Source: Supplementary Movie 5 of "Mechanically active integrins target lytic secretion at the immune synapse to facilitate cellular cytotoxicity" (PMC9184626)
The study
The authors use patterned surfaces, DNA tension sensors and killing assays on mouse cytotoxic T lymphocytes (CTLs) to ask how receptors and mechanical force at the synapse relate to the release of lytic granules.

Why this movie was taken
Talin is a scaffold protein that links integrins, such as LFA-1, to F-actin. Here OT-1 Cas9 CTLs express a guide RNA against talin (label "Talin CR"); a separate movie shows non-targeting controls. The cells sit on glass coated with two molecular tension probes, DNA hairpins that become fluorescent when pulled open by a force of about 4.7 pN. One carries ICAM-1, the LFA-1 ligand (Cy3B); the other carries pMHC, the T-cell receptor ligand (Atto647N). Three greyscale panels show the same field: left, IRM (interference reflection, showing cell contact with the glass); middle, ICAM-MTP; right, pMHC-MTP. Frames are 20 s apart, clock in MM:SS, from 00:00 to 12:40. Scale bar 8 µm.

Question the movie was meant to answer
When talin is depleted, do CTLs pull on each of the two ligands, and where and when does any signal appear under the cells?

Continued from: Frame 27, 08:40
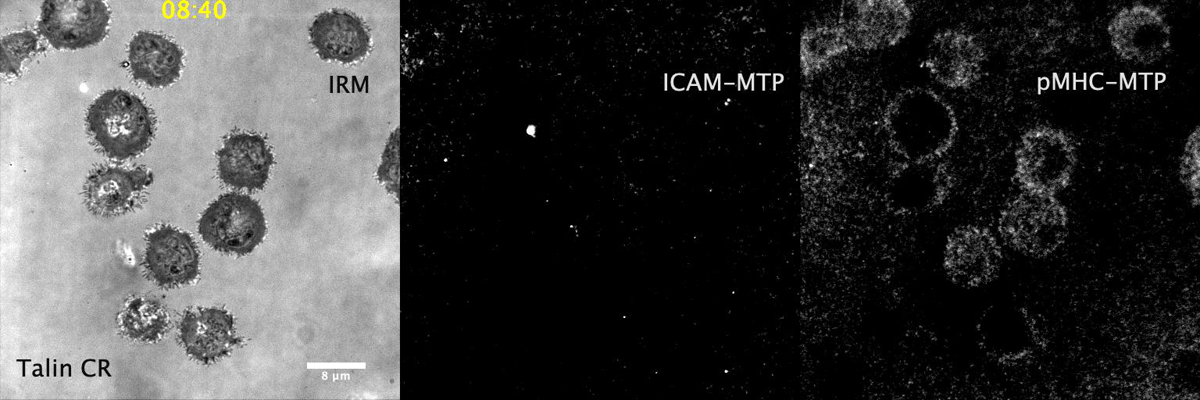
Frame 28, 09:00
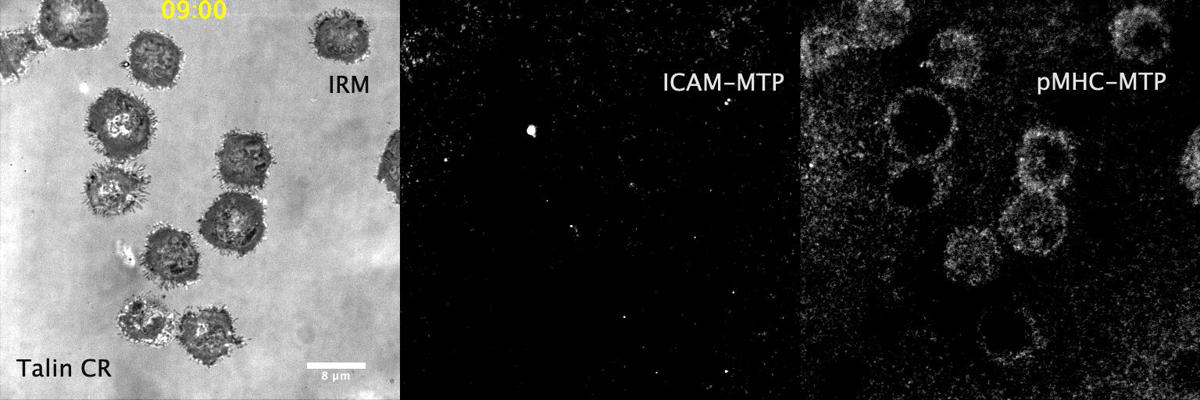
The retracting CTL below the largest one has pulled its side lobe back in within 20 s, so that protrusion failed to establish a lasting contact. Where the dark lobe extended at 08:40, thin, straight processes now radiate from the body, and similar ones fringe most of the margin. They are probably retraction fibres left attached as the membrane withdrew, though some could be new filopodia. The 08:40 suggestion of new exploration therefore holds only briefly, if at all. TCRs still pull on pMHC in a faint, broken ring around this cell, so it is shrinking without fully disengaging.

The small lower-left CTL also loses close contact, on the side facing its lowest neighbour, where raised membrane replaces part of its dark footprint. It still lacks clear pMHC-MTP signal, consistent with poorly sustained adhesion.

Most other CTLs keep their footprints and pMHC pulling. No distinct ICAM-MTP signal accompanies either withdrawal, so weak LFA-1 anchorage remains plausible, but unproven, as the cause.

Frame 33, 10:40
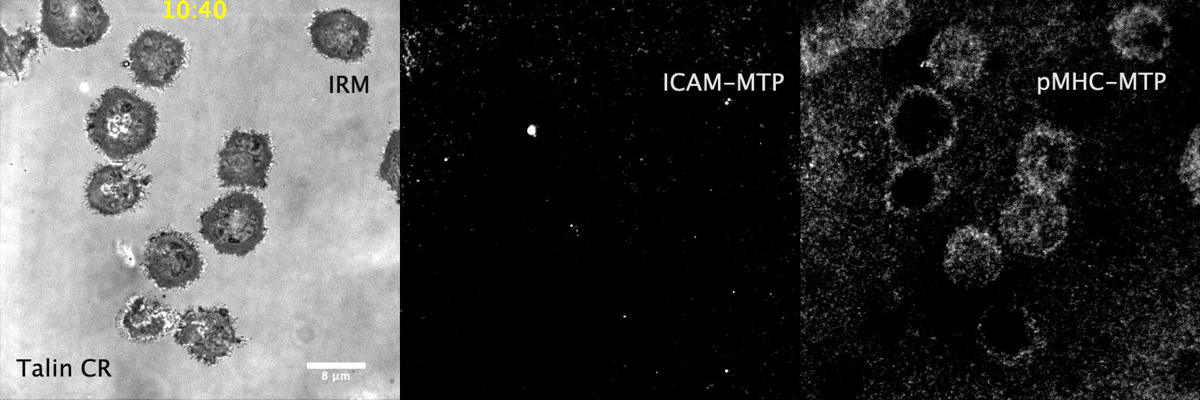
The retracting CTL below the largest one has stopped shrinking and partly re-established its synapse, so talin-depleted cells can steady a failing contact without a detectable LFA-1 pull. From 09:40 it presses dark patches, then a narrow lobe, onto the glass on the side facing away from the field edge. By 10:20–10:40 its body makes more even, close contact around a small raised centre, with fewer long fibres, though it stays smaller than at its peak. Its faint, broken pMHC ring becomes clearer over the same steps. Probably renewed actin growth at the edge brings more TCRs onto pMHC.

Other mature contacts fill in instead of staying hollow. The lower central-right CTL, briefly notched at 09:40 before rounding up, now opens pMHC probes across its centre at least as strongly as at its rim, as the lower-middle CTL also does. Central TCRs may be loaded again as actin returns, or opened probes may be gathering there. The small lower-left CTL keeps remodelling a patchy contact without clear pMHC pulling.

The upper-right CTL's remaining ICAM-MTP signal drops by about half between 09:00 and 10:00, whereas the upper-left edge cell still pulls strongly and its neighbour gains a few specks.

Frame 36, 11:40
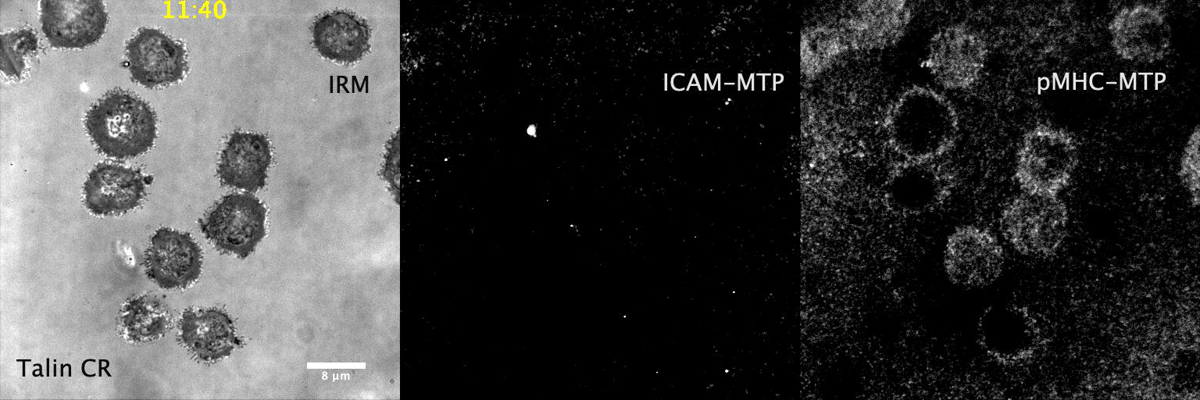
The talin-depleted CTL below the largest one keeps rebuilding its synapse, though by fits and starts and still without detectable LFA-1 pulling. Its margin first bristles with fine processes, and at 11:20 a raised channel opens from the edge facing its large neighbour toward its centre. Within 20 s the cell has pressed most of that channel back onto the glass, leaving a wider, more even rim. Actin-driven spreading is probably competing with contraction at an edge that lacks firm integrin anchorage. Its pMHC ring stays faint and broken, so closer contact has not clearly recruited more TCR pulling.

Two other cells change their pattern of pull: the upper central-right CTL shows a clearer pMHC rim than centre, and the lowest CTL's pMHC arc brightens around an empty centre but stays one-sided, as the cell draws its irregular footprint into a rounder one. The small lower-left CTL swaps its raised gap for a mottled mosaic yet still shows no clear TCR force, so contact alone is not enough. The lower-middle and lower central-right CTLs keep pulling across their centres. ICAM-MTP is essentially unchanged.

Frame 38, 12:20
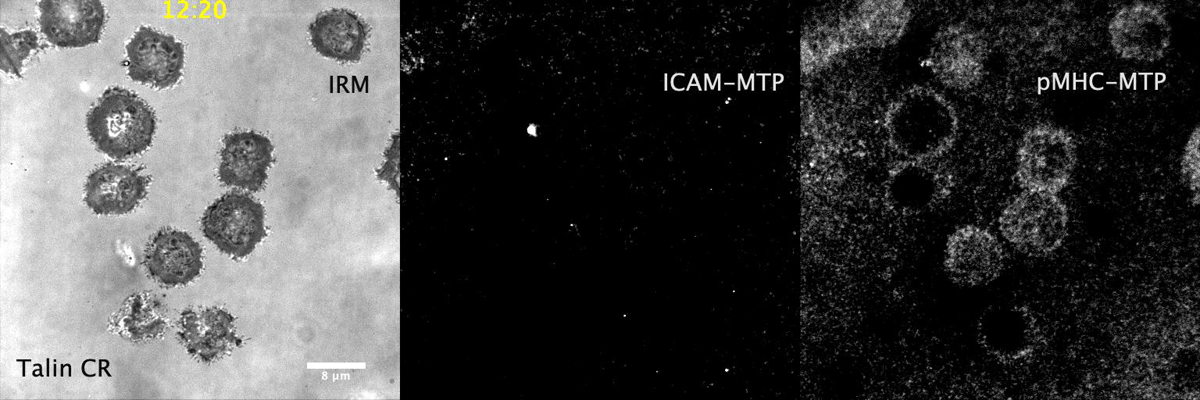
The small lower-left CTL is failing to hold its synapse, again without clear TCR pulling. Its mottled footprint stays roughly round until 12:00, then within 20 s breaks into irregular dark patches with raised membrane between them and a ragged flap reaching away from its neighbour. Unstable adhesion without talin, or poor cell health, could explain this. The pMHC-MTP signal around this cell looks lower than on open glass, so locally lost probe might also hide some pulling.

The lowest CTL becomes jagged and notched too, so the rounding I described at 11:40 was temporary. It keeps a thin, incomplete pMHC ring, showing that TCR force can outlast a changing margin. The CTL below the largest one loses its small dark side lobe by 12:00, leaving fine processes, while the lower central-right CTL smooths its angular edge, probably through actin remodelling.

Other pMHC patterns persist, and no new ICAM-MTP signal accompanies these changes.

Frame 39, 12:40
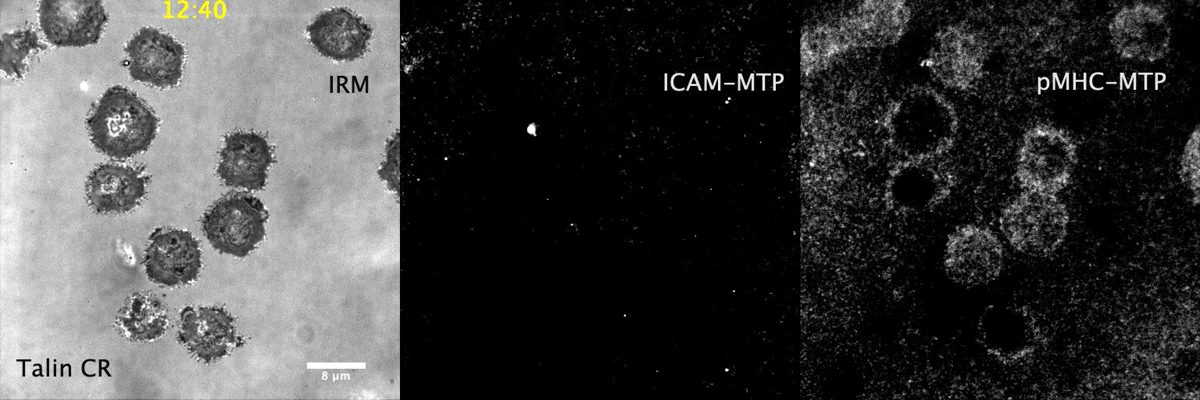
The small lower-left talin-depleted CTL has drawn back the ragged flap it extended at 12:20, becoming rounder and more compact. Its contact remains broken into dark patches with raised membrane between them, so it has pulled in its edge without repairing its synapse, and it still shows no clear pMHC-MTP signal.

Its neighbours keep remodelling. The lowest CTL regains a more even outline, with a curved fold of close membrane at one edge, probably an actin-driven ruffle. The CTL below the largest one gathers its scattered raised patches into a compact centre inside a broad rim, and its pMHC ring looks slightly clearer.

Synapses end in two forms. Beneath the largest CTL, the one below it and the lowest one, ring centres are darker than open glass, so local probe loss by stripping or uptake, or exclusion of loose fluorescent probe, could add to the effects of actin clearing and raised membrane. The lower central-right, lower-middle and upper newcomer CTLs instead open pMHC probes across their centres.

The movie ends with most CTLs pulling on pMHC. Distinct ICAM-MTP signal remains beneath the upper-left edge cell, while most footprints show none, although weak or brief LFA-1 forces could escape detection.

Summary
CTLs load TCRs and LFA-1 through actin at the synapse, and talin normally links LFA-1 to that actin. These talin-targeted CTLs still landed, spread and pulled on pMHC. Several were already spread at 00:00 with pMHC rings. New cells went from touchdown to detectable TCR force within tens of seconds: one by 01:20, another from its lobed footprint at 01:40 to clear signal at 02:20. The cell below the largest CTL landed at 04:00, joined its contact patches by 04:20 and formed a ring by 06:00, as its centre lifted from the glass. Edge actin flow and central actin clearing probably shape such rings, though actin was not imaged. Some rings stayed hollow; others, such as the lower central-right CTL's, filled in by about 10:00.

Synapses were not all stable. The cell below the largest CTL lost pMHC signal from about 06:00, shrank from 07:40 to 09:00, leaving fine processes, then partly rebuilt by 10:40. The small lower-left CTL lost its early pMHC arc around 05:00 and repeatedly broke up its contact. Most others stayed attached and pulling to 12:40.

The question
Most talin-targeted CTLs pull on pMHC above about 4.7 pN: signal appears soon after contact, usually diffuse at first and then peripheral (00:00, 02:20, 04:40, 06:00), with central signal later in several cells. Most footprints show no distinct ICAM-MTP signal, even during landing (00:20, 02:00, 04:20). Two cells are exceptions. The upper-left edge cell carries ICAM-MTP arcs or patches from about 01:00 to the end, and the upper-right CTL forms a full ring that peaks at 03:00–03:20, about seven times nearby glass, and then fades. Both follow the footprint, so they are probably real LFA-1 force, perhaps from residual talin. The single bright spot is probably debris or an aggregate. In the non-targeting control movie, ICAM-MTP rings or patches lie beneath most footprints from early on, which supports talin being needed for most LFA-1 pulling. That is one field per condition, display scaling may differ, and weaker or brief pulls could be missed.

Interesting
1. Centres diverge. The cell below the largest CTL pulled across its middle at 04:00, but by 06:40 its centre was darker than open glass, while the lower central-right CTL's centre filled in. Stripping or uptake of probe, exclusion of loose fluorescence, or actin clearing and return could explain this. The patterns are clear, the cause is not. A permanently fluorescent label on the probe's anchored strand and another on the ligand, with F-actin imaging, would separate these.

2. In the CTL that retracted (07:40–09:00), the pMHC ring dimmed first, from about 06:00, while the footprint was still widening. Falling TCR load may precede, and perhaps permit, retraction. The order is fairly clear in this one cell; its link to talin is unproven. Compare retraction and ring intensity with controls and talin re-expression.

3. The upper-right CTL's LFA-1 ring built only after spreading stopped and faded within about a minute, while its TCRs kept pulling. LFA-1 and TCR forces can therefore rise and fall separately; both were highly transient in migrating naive T cells (PMC8880789). The burst is clear, residual talin is a guess. Staining each imaged cell for talin would test whether only unedited cells pull.

